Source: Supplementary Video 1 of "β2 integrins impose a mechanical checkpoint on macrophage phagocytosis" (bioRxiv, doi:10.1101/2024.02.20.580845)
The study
The authors give macrophages hydrogel (DAAM) particles of matched size (9-11 µm) and coating but different stiffness, and test whether and how target stiffness affects phagocytosis.

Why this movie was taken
It is the stiff-target (18 kPa) part of a live comparison with soft (0.6 kPa) particles. Cells are mouse macrophages derived from HoxB8-ER-immortalised progenitors, expressing f-tractin-mCherry, an F-actin probe (magenta). Particles are IgG-coated and fluorescent (green); yellow arrows mark particles. Spinning disk confocal, 63×; stacks with 0.3 µm slices, about one every 10-15 s. After a title card come three examples (the last labelled 1C), each shown first as a 3D maximum intensity projection, then as orthogonal views: large panel in the plane of the dish, with side views to its right and below; thin lines are the crosshairs. Printed clock is h:min:s and belongs to each clip; the last frame reads 0:08:15. Scale bar in that frame 15 µm.

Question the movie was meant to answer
What does macrophage F-actin do around a stiff particle after contact, where and how fast, and what becomes of the particle?

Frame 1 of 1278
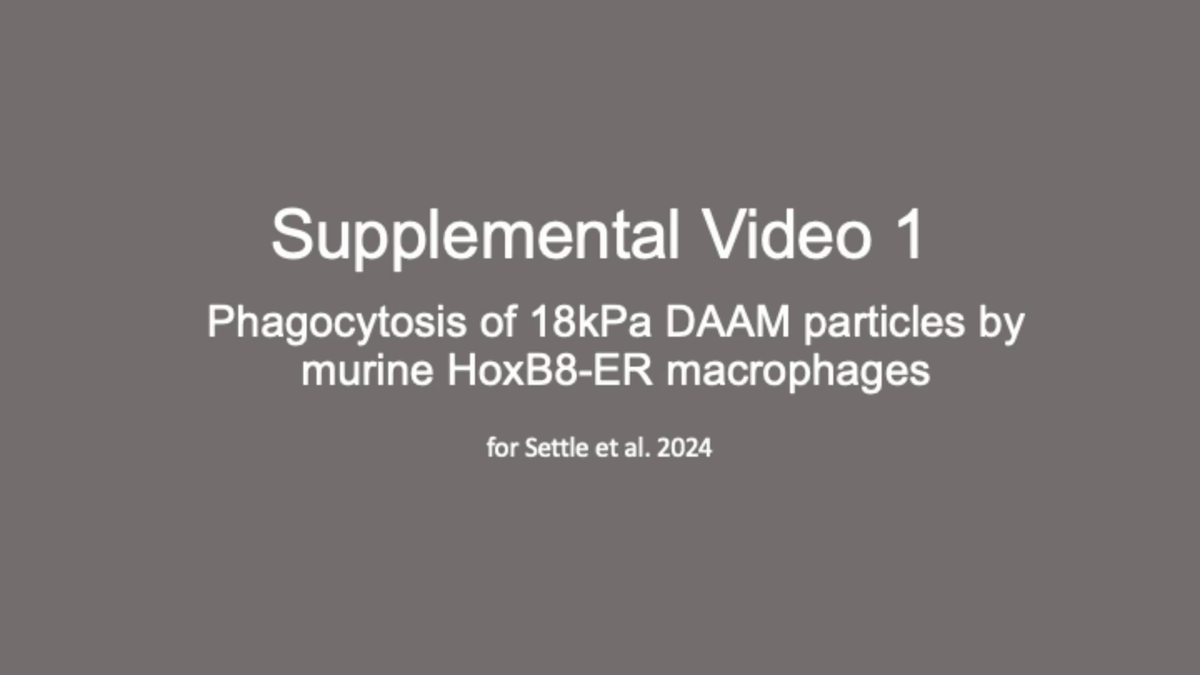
The system is a mouse macrophage meeting an IgG-coated hydrogel sphere of 9-11 µm, a target approaching the size of a whole cell. From other work, Fcγ receptors that bind the IgG cluster and signal through Src-family kinases, Syk, PI3K and Rho-family GTPases. Arp2/3-driven actin polymerisation then pushes the membrane over the target as a phagocytic cup, with further receptor engagement guiding its edge, while myosin contributes contractility. Actin usually clears from the cup base as the rim advances, and the rim finally closes and fuses to seal a phagosome. Covering a sphere this large also demands much extra membrane.

Because size and coating are matched, the stiffness comparison asks whether the macrophage also reads mechanical resistance. An 18 kPa particle should deform little under the cup's forces, which could plausibly strengthen receptor or integrin adhesions and speed cup advance, but that remains to be shown. The f-tractin-mCherry probe will report where F-actin gathers, and the particle's fluorescence will report its position and shape.

The frame is only a title card, announcing phagocytosis of 18 kPa particles by HoxB8-ER macrophages. No cell or particle is visible, so the state of contact, actin and uptake cannot yet be judged.

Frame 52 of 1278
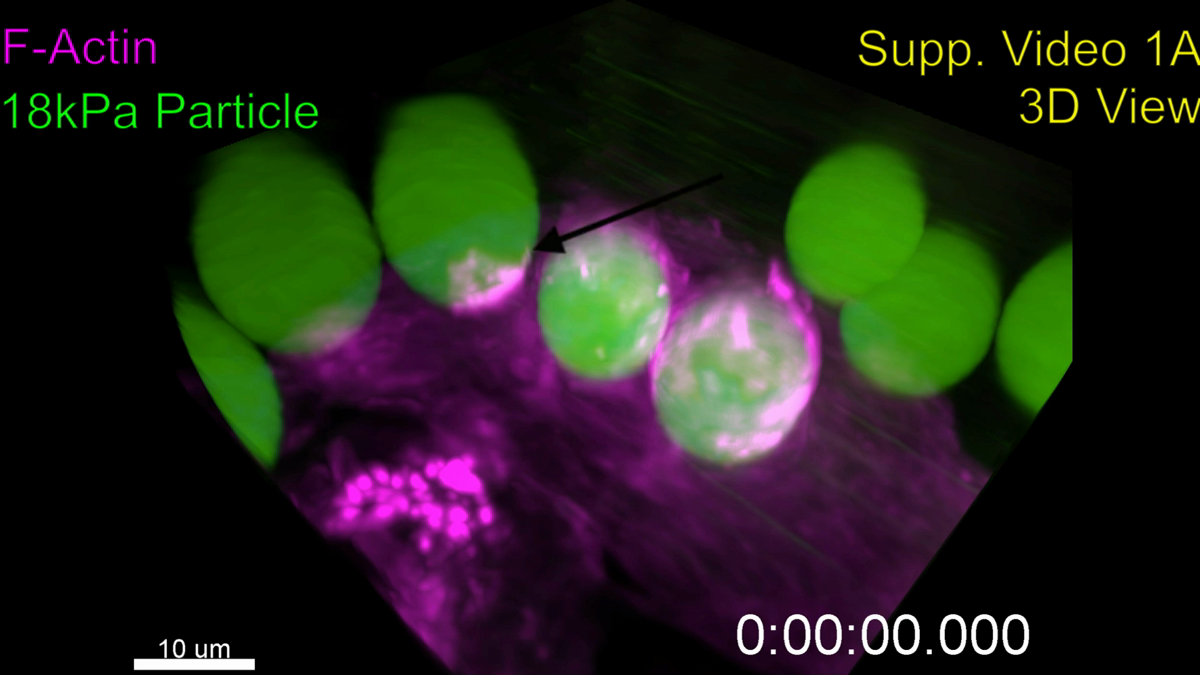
Macrophages are already working on several targets as this clip's clock starts, and the particles are at different stages. On the arrowed sphere, F-actin forms a small patch on the cell-facing side, with a bright, ragged edge and a patchier interior. This is probably a young phagocytic cup, its rim driven by Arp2/3-dependent polymerisation where Fcγ receptors have just engaged IgG. Most of that particle is still bare.

Two neighbours lie deeper in actin-rich cell material. One carries broad F-actin patches and streaks over much of its surface, the other only scattered bright spots and a partial border. They may be later cups or sealed phagosomes losing actin, but one time point cannot order them, and a projection cannot prove closure.

The cluster of roughly 1 µm F-actin dots away from the particles probably consists of podosomes, adhesions to the dish, though probe-filled vesicles are possible. The taller particles' stretched outlines probably reflect axial blur in the tilted view, not squeezing by the cell.

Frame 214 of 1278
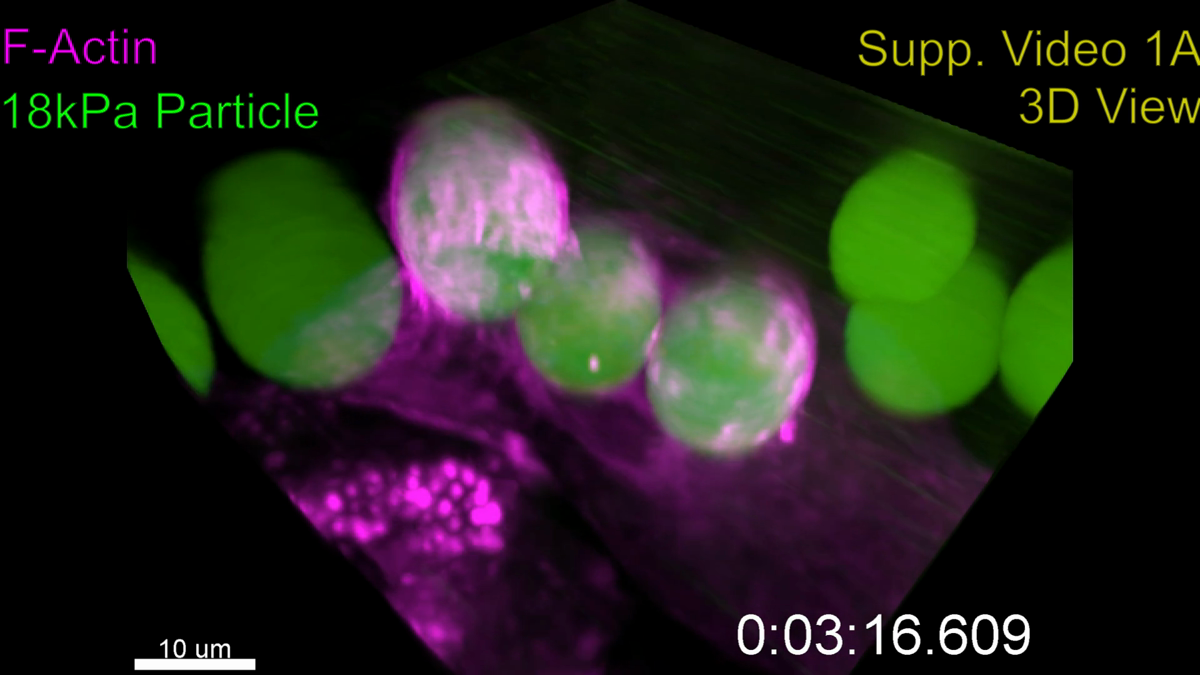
The macrophage has extended a phagocytic cup over almost the whole arrowed particle in about three minutes. By 16 s the ragged patch is a small F-actin ring with a clearing centre. By 1:18 it is a broad band encircling the sphere, and by 2:14 only the far cap is bare. F-actin now reaches that pole, although a projection cannot prove sealing. Covering half a circumference, about 15 µm, implies a rim speed of roughly 5 µm/min. Polymerisation probably drives the front while filaments behind it disassemble, leaving the base depleted; the streaks along the advance may be bundled or tensioned filaments. The particle shows no obvious squeezing.

The particle on the other side advances far less, its weak F-actin patch only widening, so stiffness alone does not set when a cup takes off.

The dots persist, rounded and uneven in size, so probe-filled vesicles, perhaps lysosomes, now seem likelier than podosomes.

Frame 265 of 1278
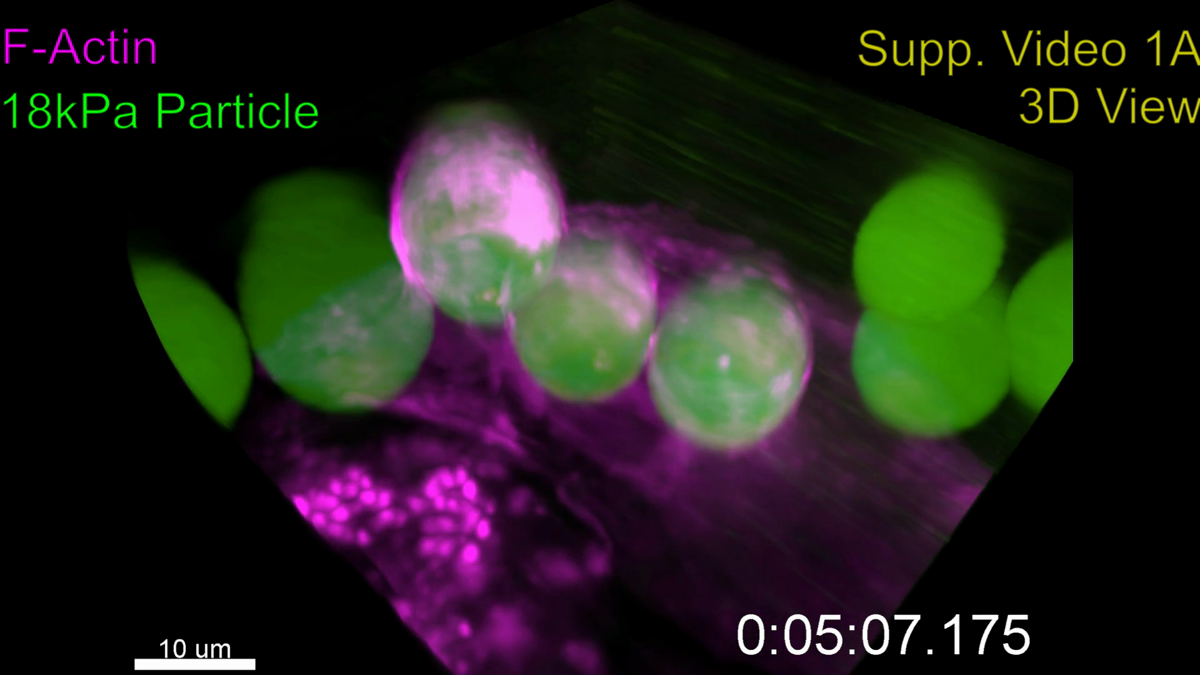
Having covered the arrowed particle, the macrophage does not simply strip off its actin coat. It re-forms F-actin in bright local patches: at the cell-facing base around 3:55, on one flank from about 4:27 to 4:43, and on the opposite flank by 5:07. The base dims again by 4:27, so the base clearing I described was not one-way. Each patch comes and goes within tens of seconds, suggesting local bursts of polymerisation and disassembly, perhaps driven by fluctuating phosphoinositide and Rho-GTPase signals. They could help close the cup or move the particle, but it barely moves and keeps its shape.

The deeper neighbour loses most of its patches, leaving small spots and a faint border, as expected of a phagosome shedding actin. The slower particle shifts about 3 µm toward the cell as its contact widens modestly, without a bright rim, so it may be pulled or rolled inward.

The dots regroup within tens of seconds, further favouring vesicles.

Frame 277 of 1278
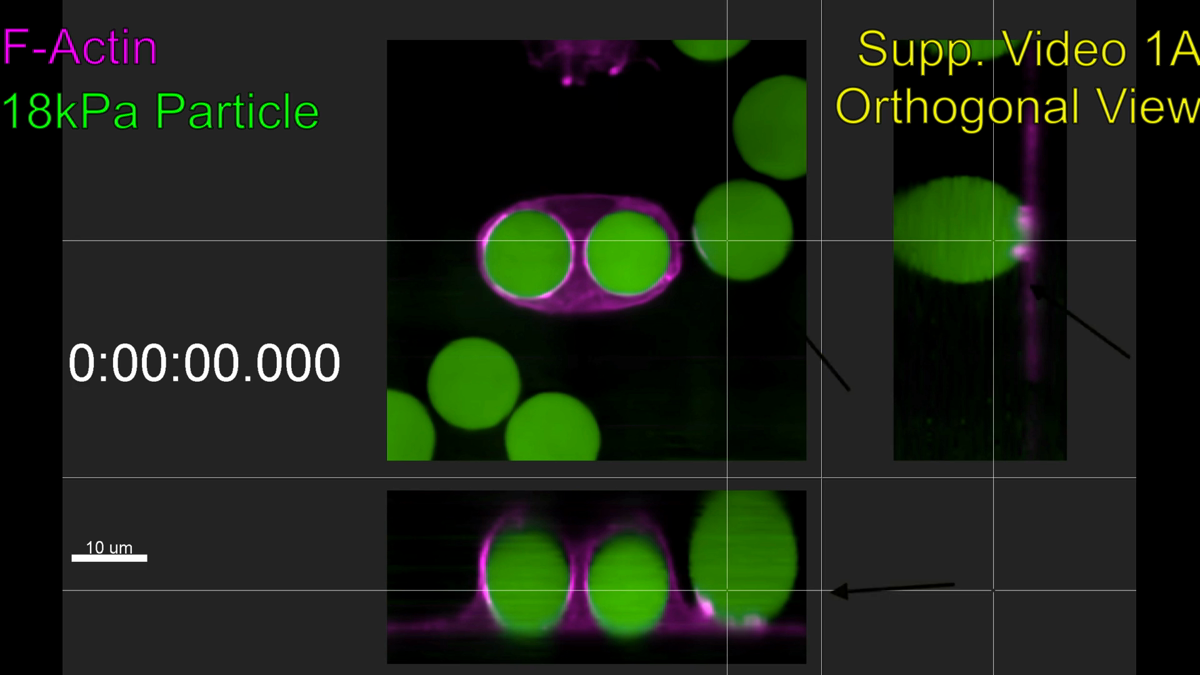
The clock has restarted, so this is the first clip's opening moment in optical section, not a later stage. The young cup under the arrowed particle is already a ring: both side views cut through two bright F-actin spots about 5-6 µm apart, with weaker signal between them. The base was therefore clearing earlier than I inferred from the projection, probably because actin assembles at the rim while filaments behind it disassemble. The macrophage starts this cup from a thin actin sheet spread on the dish, gripping the particle from below and on the side facing its body.

The two deeper particles sit inside the cell body, each completely ringed at mid-height by F-actin, separate in places from the outer cortex. One shell is stronger and patchier, consistent with its being at an earlier stage. Actin over their tops is faint, so sealing remains unproven. All particles are round in the dish plane, and even the lightly contacted one is tall in side view, confirming axial blur rather than squeezing.

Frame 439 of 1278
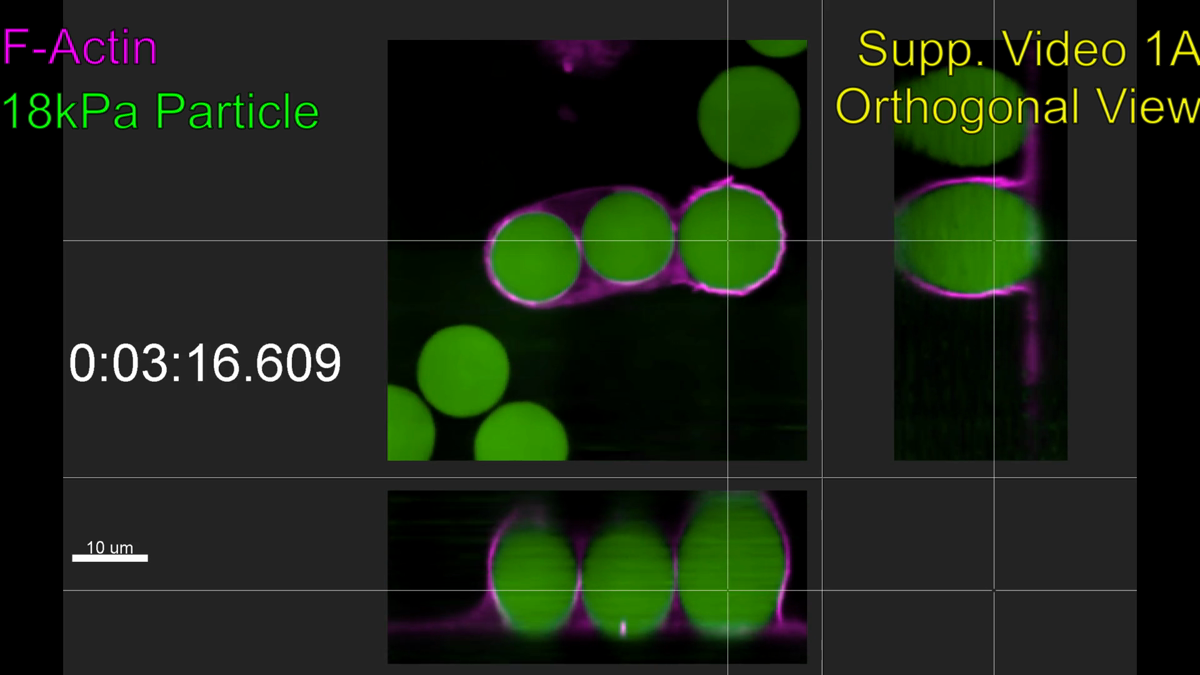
The macrophage drives the cup up this sphere as a travelling belt of actin, and the sections show its layers. By 1:18 a thick, smooth F-actin ring encircles the lower part of the particle while the base has dimmed. By 2:14 the front is well past the equator, and by 3:16 F-actin lines both flanks almost to the top, where the stack's edge hides any closure. Behind the front, the thick belt thins to an irregular outer line with small folds and spikes, in places separated from the particle, so actin against the target has probably disassembled, leaving mostly outer cortex and ruffles.

As the new cup rises, the internalised particle next to it swells. Mostly between about 1:34 and 2:37 its diameter grows by roughly 8%, in side view too, while its fluorescence falls by about 30%, as if the hydrogel is diluted by taking up water. Bare particles and the other internalised one change little. It had probably been compressed in its phagosome and is now relaxing; a change in phagosome fluid or cortical tension could do this, but nothing here reports either. Swelling and small shifts of both particles close the gap between them. The new particle stays round in plane, with no visible constriction.

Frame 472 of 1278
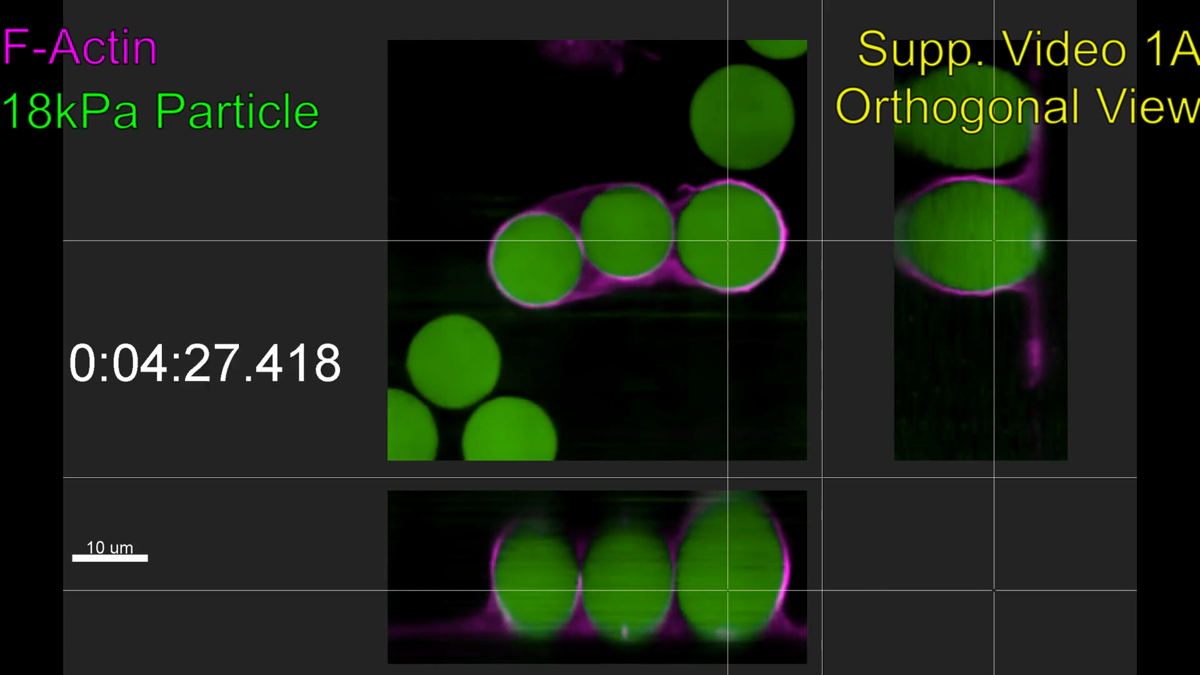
The macrophage now tightens its covering around the newly engulfed particle. At 3:16 a ragged F-actin line with folds and spikes stood partly off the surface. It flattens progressively, and by 4:27 a smoother, closely fitting layer remains, with one small ruffle where the particle meets the cell body. Spare membrane is probably being used or retracted, perhaps aided by cortical tension. Despite that, the particle stays round and in place.

At 4:27 F-actin brightens along the outward flank, and the side view shows the reinforcement spanning several micrometres of height. This matches the late flank patch in the projection, so it is local renewed assembly at the cell edge. The top remains faint, so sealing is still unproven. The two deeper particles keep their actin borders with little change.

The lightly contacted particle shifts about 1 µm, but bare particles away from the cell drift similarly at the same time, so my earlier suggestion of inward pulling is weakened.

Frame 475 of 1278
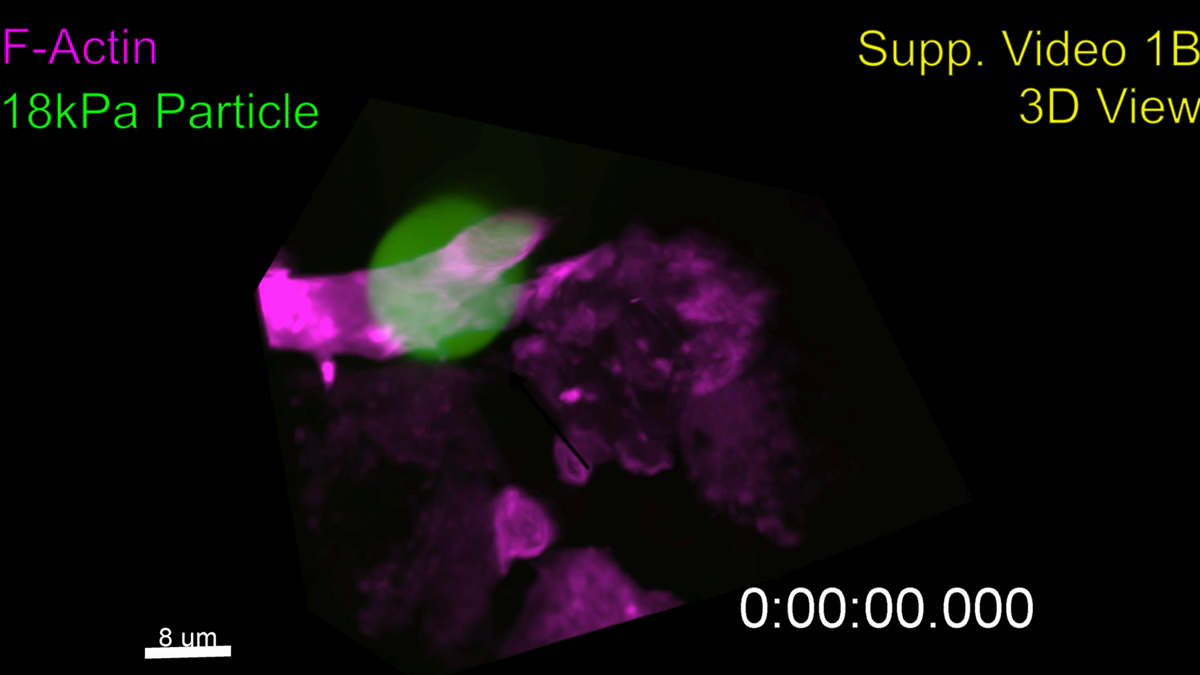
Two macrophages flank the arrowed particle as the second clip's clock starts, and it is not yet clear which, if either, has engaged it. One reaches in with a thick, actin-rich extension from the edge of the imaged volume; its broad, streaked F-actin sheet overlaps the sphere and ends in a tongue-like lobe with a brighter margin and paler interior. In a projection the sheet may lie behind or beneath the particle rather than on it, and no rim or round patch like the first clip's young cup is visible. The lobe could be a leading edge built by Arp2/3, a ruffle, or the lining of another target partly hidden behind this one.

The other macrophage, ruffled and spread on the opposite side, comes close to the same particle and might compete for it, but contact is unproven. Its weaker signal may only reflect lower f-tractin expression, not less F-actin. The particle looks round, without visible indentation.

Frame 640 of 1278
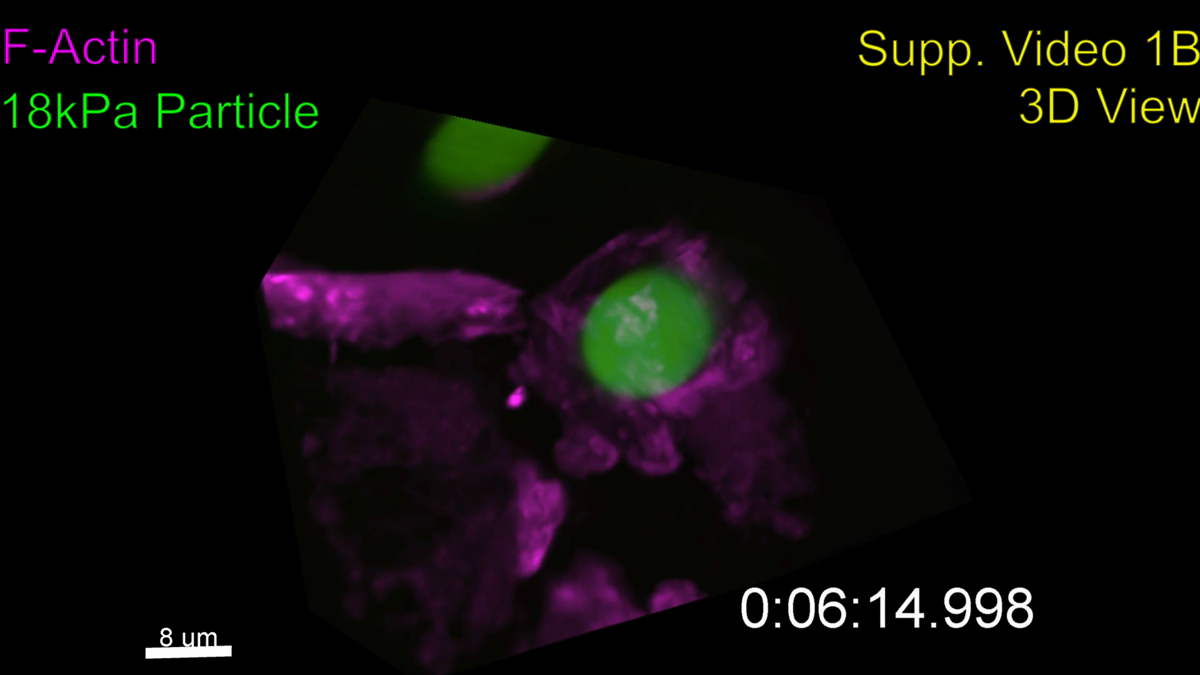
The two macrophages contest the particle, and the neighbour wins. The sphere first moves about half its diameter toward the neighbour by 0:30, sliding clear of much of the first cell's sheet, so that overlap was not a cup. The lobe left behind keeps its own particle signal to about 1:00, so it was probably lining a second target. The first macrophage then seems to engage the sphere itself: from 1:15 a bright F-actin focus flares where its tip overlaps it, becoming a small ring by 2:15, while the sphere moves back by about a third of its diameter. This is probably a young cup, but its ring never advances.

From about 2:15-2:30 the neighbour builds F-actin on its side, curls a crescent round the sphere by 3:15 and sends a ragged front to the opposite pole by about 4:15, roughly 8-9 µm/min. The first cell's contact flares once more at 3:00-3:15 and is gone as that front passes. By 4:30 actin-rich folds ring the particle, and by 6:15 it is deeper and a gap separates it from the first cell.

A bright tapered wedge, present from 3:15, lies on the winner's side, so it is more likely a stretched tether or local burst than the closing rim. The particle stays round; sealing is unproven.

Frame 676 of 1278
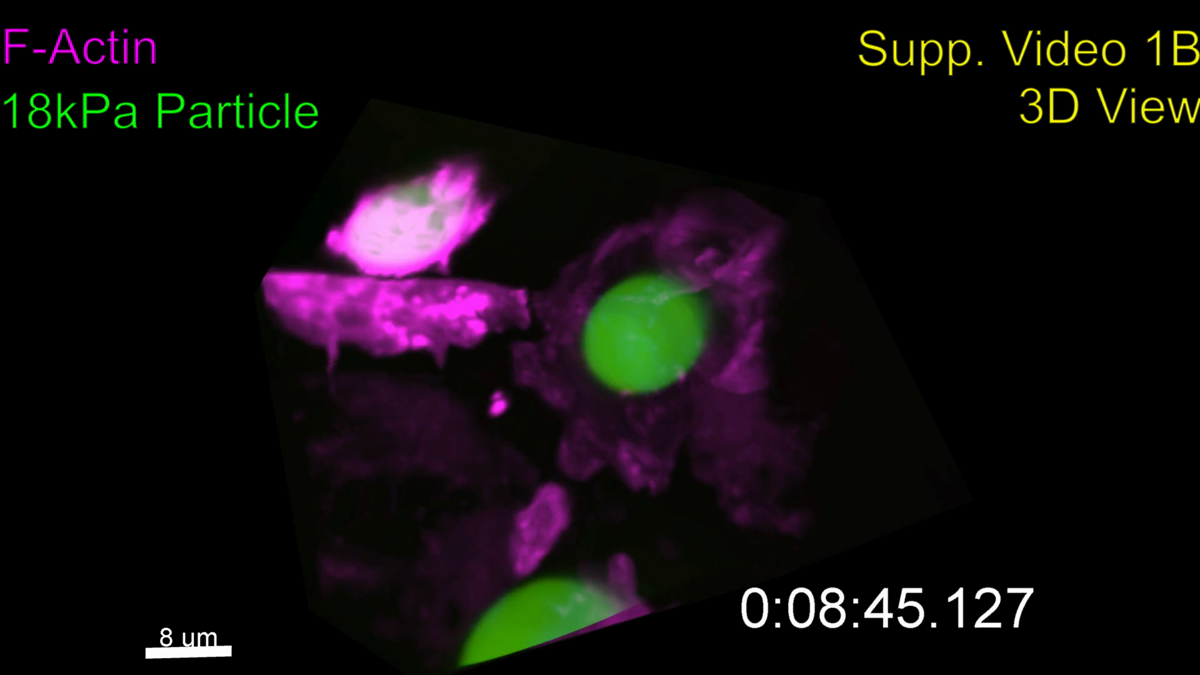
A new particle enters the imaged volume beside the first macrophage, the one that lost its target, and is rapidly wrapped in F-actin. A thin crescent on its lower face at 6:45 thickens by 7:30, and by 8:00 actin covers most of the visible surface, with ragged folds and a small, less-covered area remaining at 8:45. The largest gain takes about 30 s, so fast rim polymerisation may be combined with the particle turning its engaged face into view. It also moves several micrometres toward that cell's extension. The strong f-tractin signal suggests the first macrophage owns this cup, through a link outside the volume; if so, its earlier loss was not a general inability to engage.

From 8:00, bright dots multiply and cluster in the extension, as podosomes or probe-filled vesicles might.

The winning neighbour keeps its round particle while the actin patches over it fade, apart from a brief streak at 8:30. This fits phagosome actin shedding, but sealing remains unproven.

